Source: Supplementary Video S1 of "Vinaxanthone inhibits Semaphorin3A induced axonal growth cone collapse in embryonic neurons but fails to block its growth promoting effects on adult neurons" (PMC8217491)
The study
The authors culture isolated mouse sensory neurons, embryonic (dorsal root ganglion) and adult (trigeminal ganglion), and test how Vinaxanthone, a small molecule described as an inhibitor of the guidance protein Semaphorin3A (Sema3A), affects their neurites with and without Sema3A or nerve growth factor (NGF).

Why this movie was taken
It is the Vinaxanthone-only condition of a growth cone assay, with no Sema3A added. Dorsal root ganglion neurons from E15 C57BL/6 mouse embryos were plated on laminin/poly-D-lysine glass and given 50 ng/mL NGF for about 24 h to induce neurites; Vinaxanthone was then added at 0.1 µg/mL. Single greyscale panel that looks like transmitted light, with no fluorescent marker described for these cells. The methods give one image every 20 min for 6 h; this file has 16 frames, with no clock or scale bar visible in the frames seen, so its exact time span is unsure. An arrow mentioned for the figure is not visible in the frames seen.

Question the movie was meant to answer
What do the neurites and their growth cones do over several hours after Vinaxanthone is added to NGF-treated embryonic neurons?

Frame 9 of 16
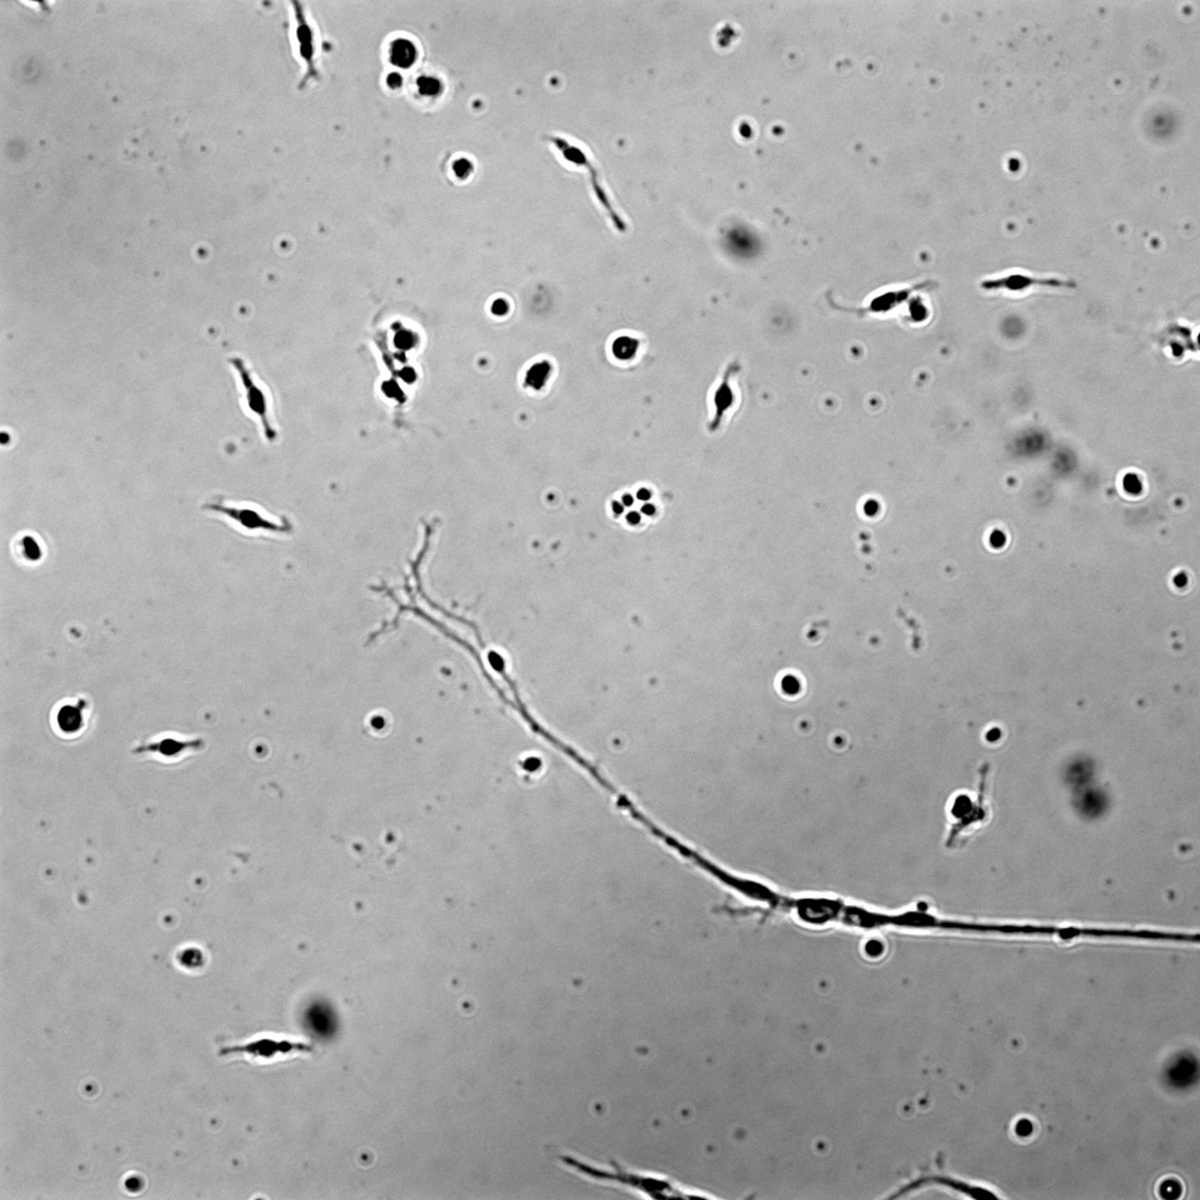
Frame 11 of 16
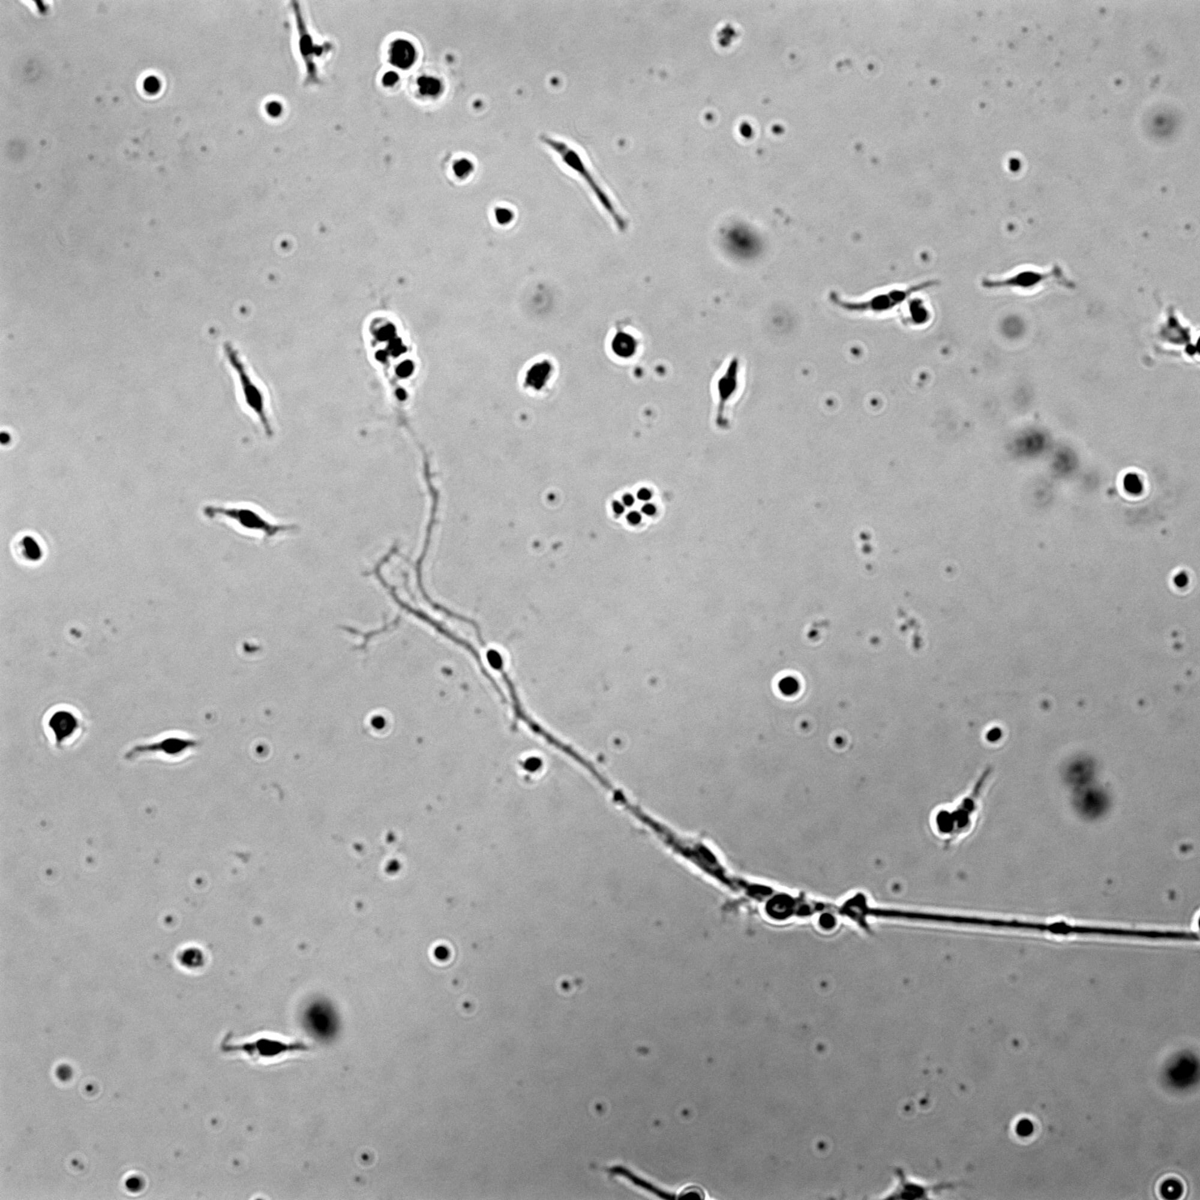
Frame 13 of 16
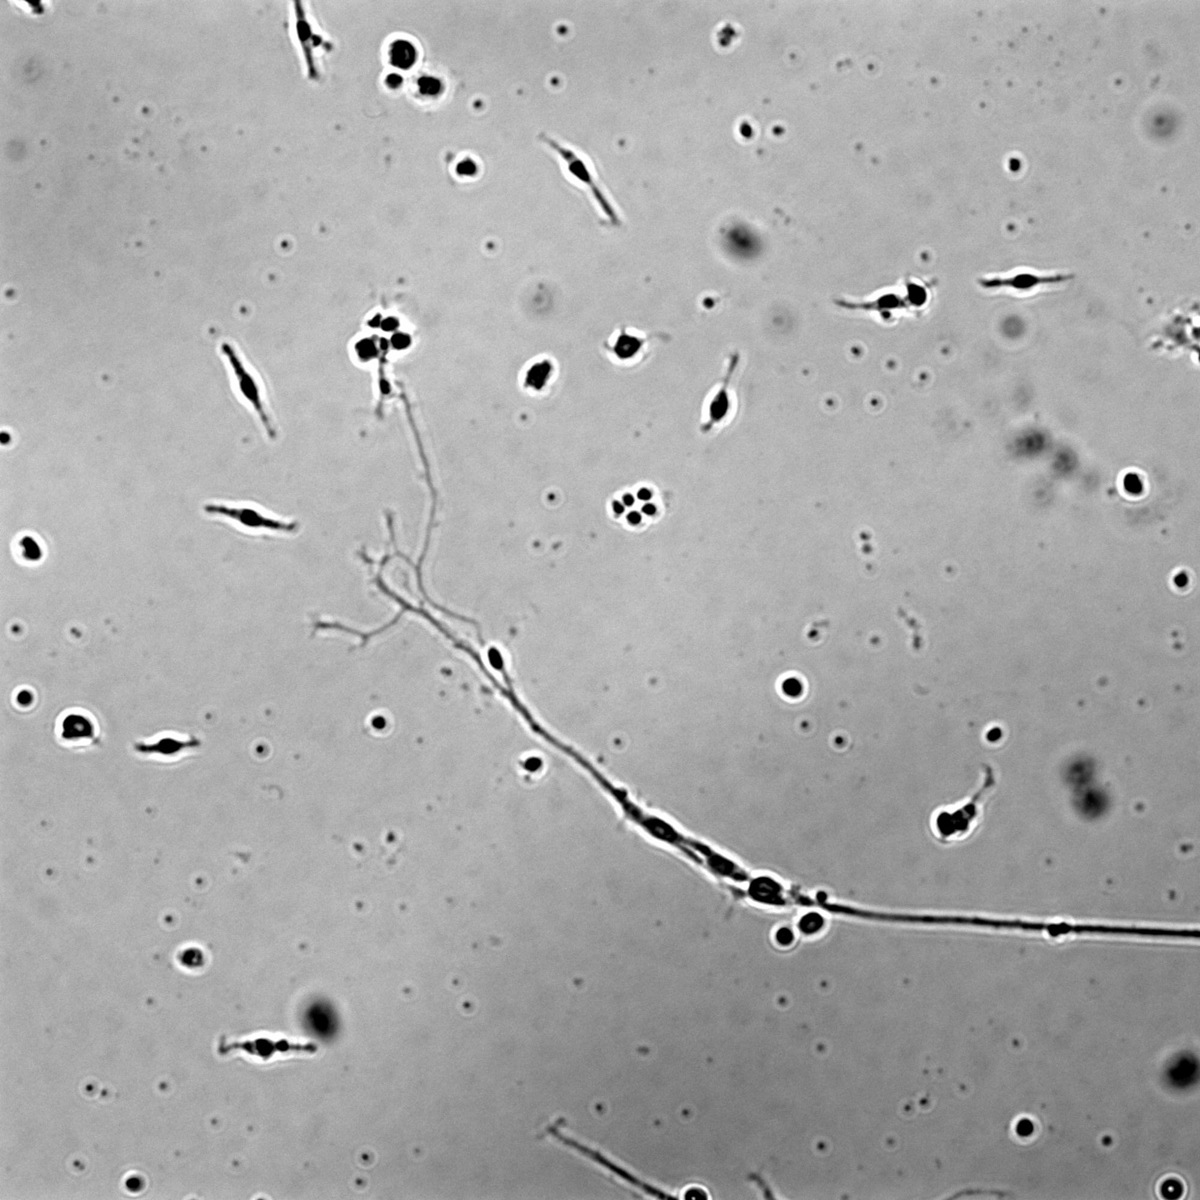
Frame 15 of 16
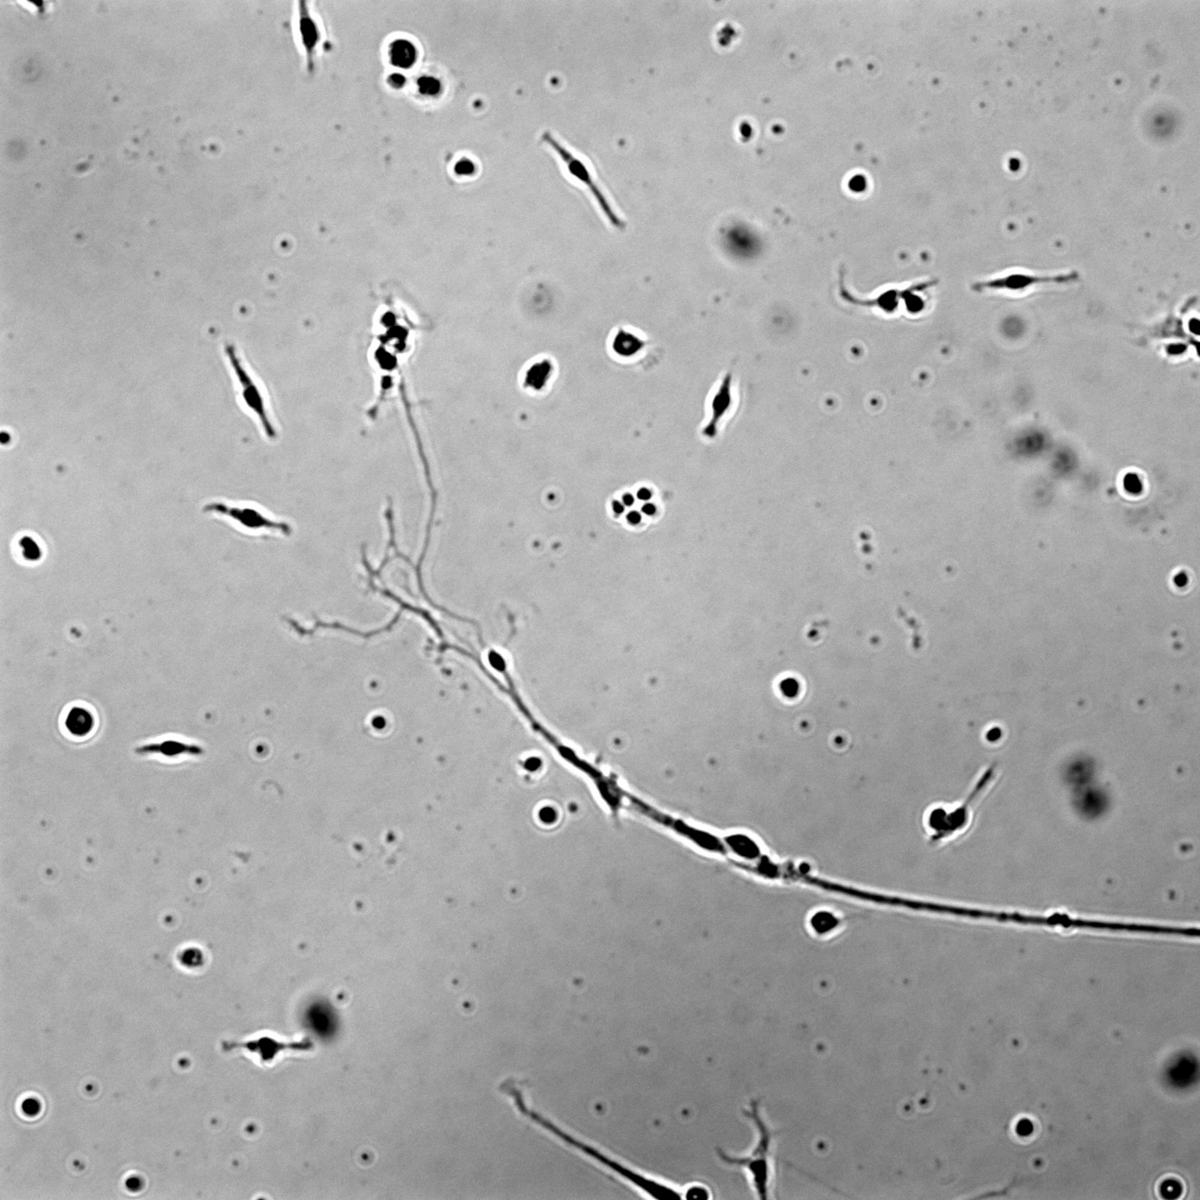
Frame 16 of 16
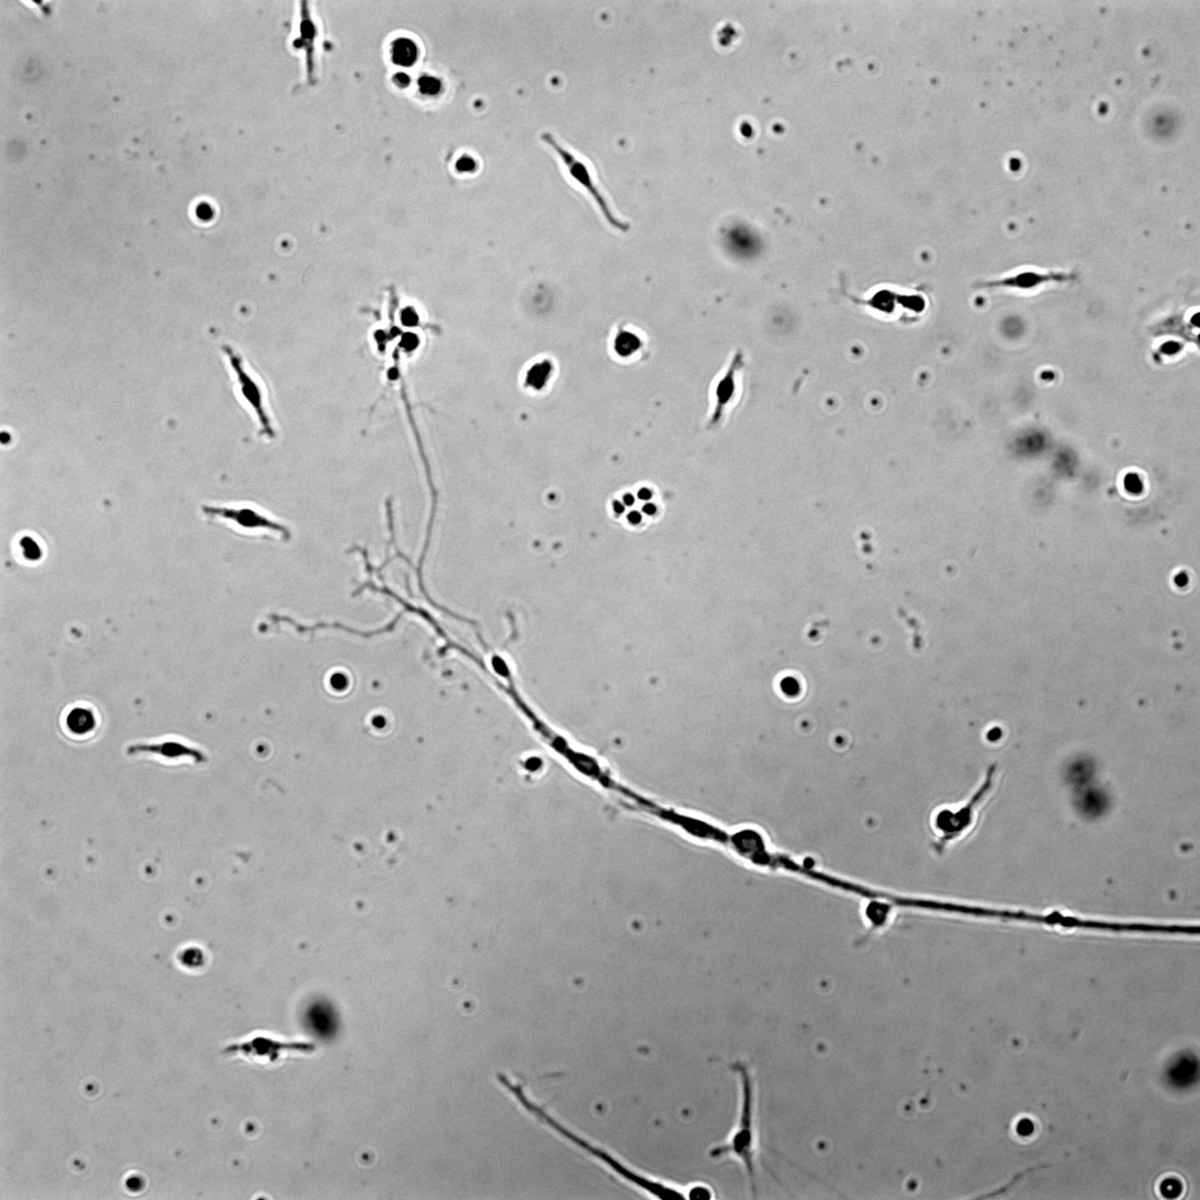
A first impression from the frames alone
The whole cable swings straight after a side-attached cell lets go, with no loss at the growth fronts. Seen: the cable's bow persists to about frame 13. A splayed cell then withdraws its processes and rounds up, and the cable shifts clearly sideways over frames 13 to 15 while the swelling stays fixed and the side twig keeps growing. Inference: attached cells serve as lateral anchors for a cable under tension, and the distal adhesions withstand the release. Since the straightened path is shorter, the cable must have shortened, thickened or slid out of the field. Known: axons carry actomyosin tension and straighten after detachment. The leading cells' own pull is an alternative.

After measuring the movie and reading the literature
Nerve cable tightens as hitchhiking cells let go
In one filmed bundle of sensory nerve fibres, a sideways bow slowly shrank by about a third and the bundle shortened by about 3% around the time that cells crawling on it drew in their feet, while its growing tips stayed out.

First, what could not be tested: nobody cut a cell, blocked contraction or measured force, and images are about 20 minutes apart. What follows is timing and geometry in one bundle, with partial support from a second.

A bundle of embryonic sensory fibres runs in from the right, bends, and climbs to a dark swelling below its branched growing front. The first reader saw it swing straight after one side cell let go. The movement is real: fixed debris stays within 2 pixels over frames 12-16 while bare stretches of the bundle move 12-16. The bow is 93-100 pixels in frames 7-12 and 63 in frame 16. But the bundle stays curved, only the middle stretch moves much, and the shift takes several intervals.

The first reader's own check, path length, came out in favour. Between the swelling and a bead on the shaft it falls from 655 to 636 pixels, about 3%, while the bead stays near one place. The swelling slips back only a few pixels, the left twig grows and the upper branch stays attached.

What let go? The named cell rounds up by frame 13, and the bare shaft beside it begins to move only after that. That favours a part for it. Yet it was crawling in from the far right over frames 4-9, when the bow already existed, and a little lift came before its release. A second candidate is a splayed foot of other cells in the same group, near x=722, which draws the bundle to a point in frame 12. The edge of lifted bundle waits there through frame 12, then moves on as that foot shrinks. Both withdraw in the same interval, a stub is still there at frame 13, and my count of foot pixels is contaminated. The data cannot choose between them, or exclude the cells' own crawling as the cause.

In S3 a footed cluster sits at a dip that flattens as the foot goes. So foot loss and loss of bow coincide in 2 of 2 bundles where both could be seen. But S3 strands also merge, and a long new foot there later has little visible effect. S2 offers no fair test. Nothing here links the effect to the drug.

The paper scores tips only; Figure 1A crops to the distal neurite and seems to stop before the late shift. Axon tension and straightening under pull are published, as are supporting cells as the neurites' main holds. What remains is a modest live example of known mechanics, seen clearly once.

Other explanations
(a) The named rounding cell was the only anchor (about 0.15). For: the clean shaft at x=880-1000 stays still until that cell is round, then moves; in frame 16 it is back on the shaft at a small kink, though its body biases the trace there. Against: it is at x~1150, 1085, 1065, 1022, 977, 920 in frames 4-9, crawling in, so it cannot have made the bow, and some lift precedes its release.
(b) The moving cell train peels, drags or contracts the cable without any foot acting as a hold (about 0.25). For: the train front goes from x~752 to 552 in frames 8-16 and the greatest lift lies by the largest cell, x~750; cell trains are present in S3 too. Against: the front passed x=720 about three to four frames before the lift edge advanced.
(c) Pull by the growth front (about 0.05). Against: the swelling moves slightly back along the cable, and front pull alone would not shorten the path.
(d) Artefact of drift, tracing or focus (about 0.05). Against: debris fixed to 2 px and the clean shaft moves 12-16 px at x=900-920.

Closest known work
Nearest: PMC5478281 (opened by keyword): olfactory axon networks; tension about 0.7 nN measured by lateral deflection; pull from a contracting explant straightens axon paths, except one held by an obstacle; thin protrusions from shafts attach to nearby axons and pull. Same: tension, straightness as measure, lateral holds. Differs: paths there lengthened 4-10% under pull; here the path shortens about 3%, and the holds look like feet of crawling cells on the dish.
PMC13342227 (opened by keyword): in mixed cultures neurites have few attachment points, mostly connect to other cells, and hang loosely after supporting cells are depleted. Same: supporting cells as holds. Differs: loss leaves slack, not a shorter path; no live release.
PMC4624864 (opened by keyword): DRG axon tension fluctuates with growth cone adhesions. Differs: tip, not shaft.
PMC5660205 (search opening only): axons actively keep rest tension.
Left as new: one live example, possibly two, of a DRG bundle shortening as crawling cells withdraw their feet.

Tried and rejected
Blob centroids on fixed debris failed; template matching replaced them and showed 2 px stability in frames 12-16. The frame 4 trace left the cable at the right edge and is not used. The first S3 trace ran off the cable and was discarded; the constrained one may swap between strands. 'One snap' was rejected by per-step lift. 'Slid out of the field' was rejected by the bead. The foot-texture count was tried as a test of foot against lift; it falls in step but is contaminated, so it is weak. A pull-down near x=800-1000 in frames 6-8 that is gone by frame 9 may be a second hold-and-release but is partly trace bias and is not relied on.

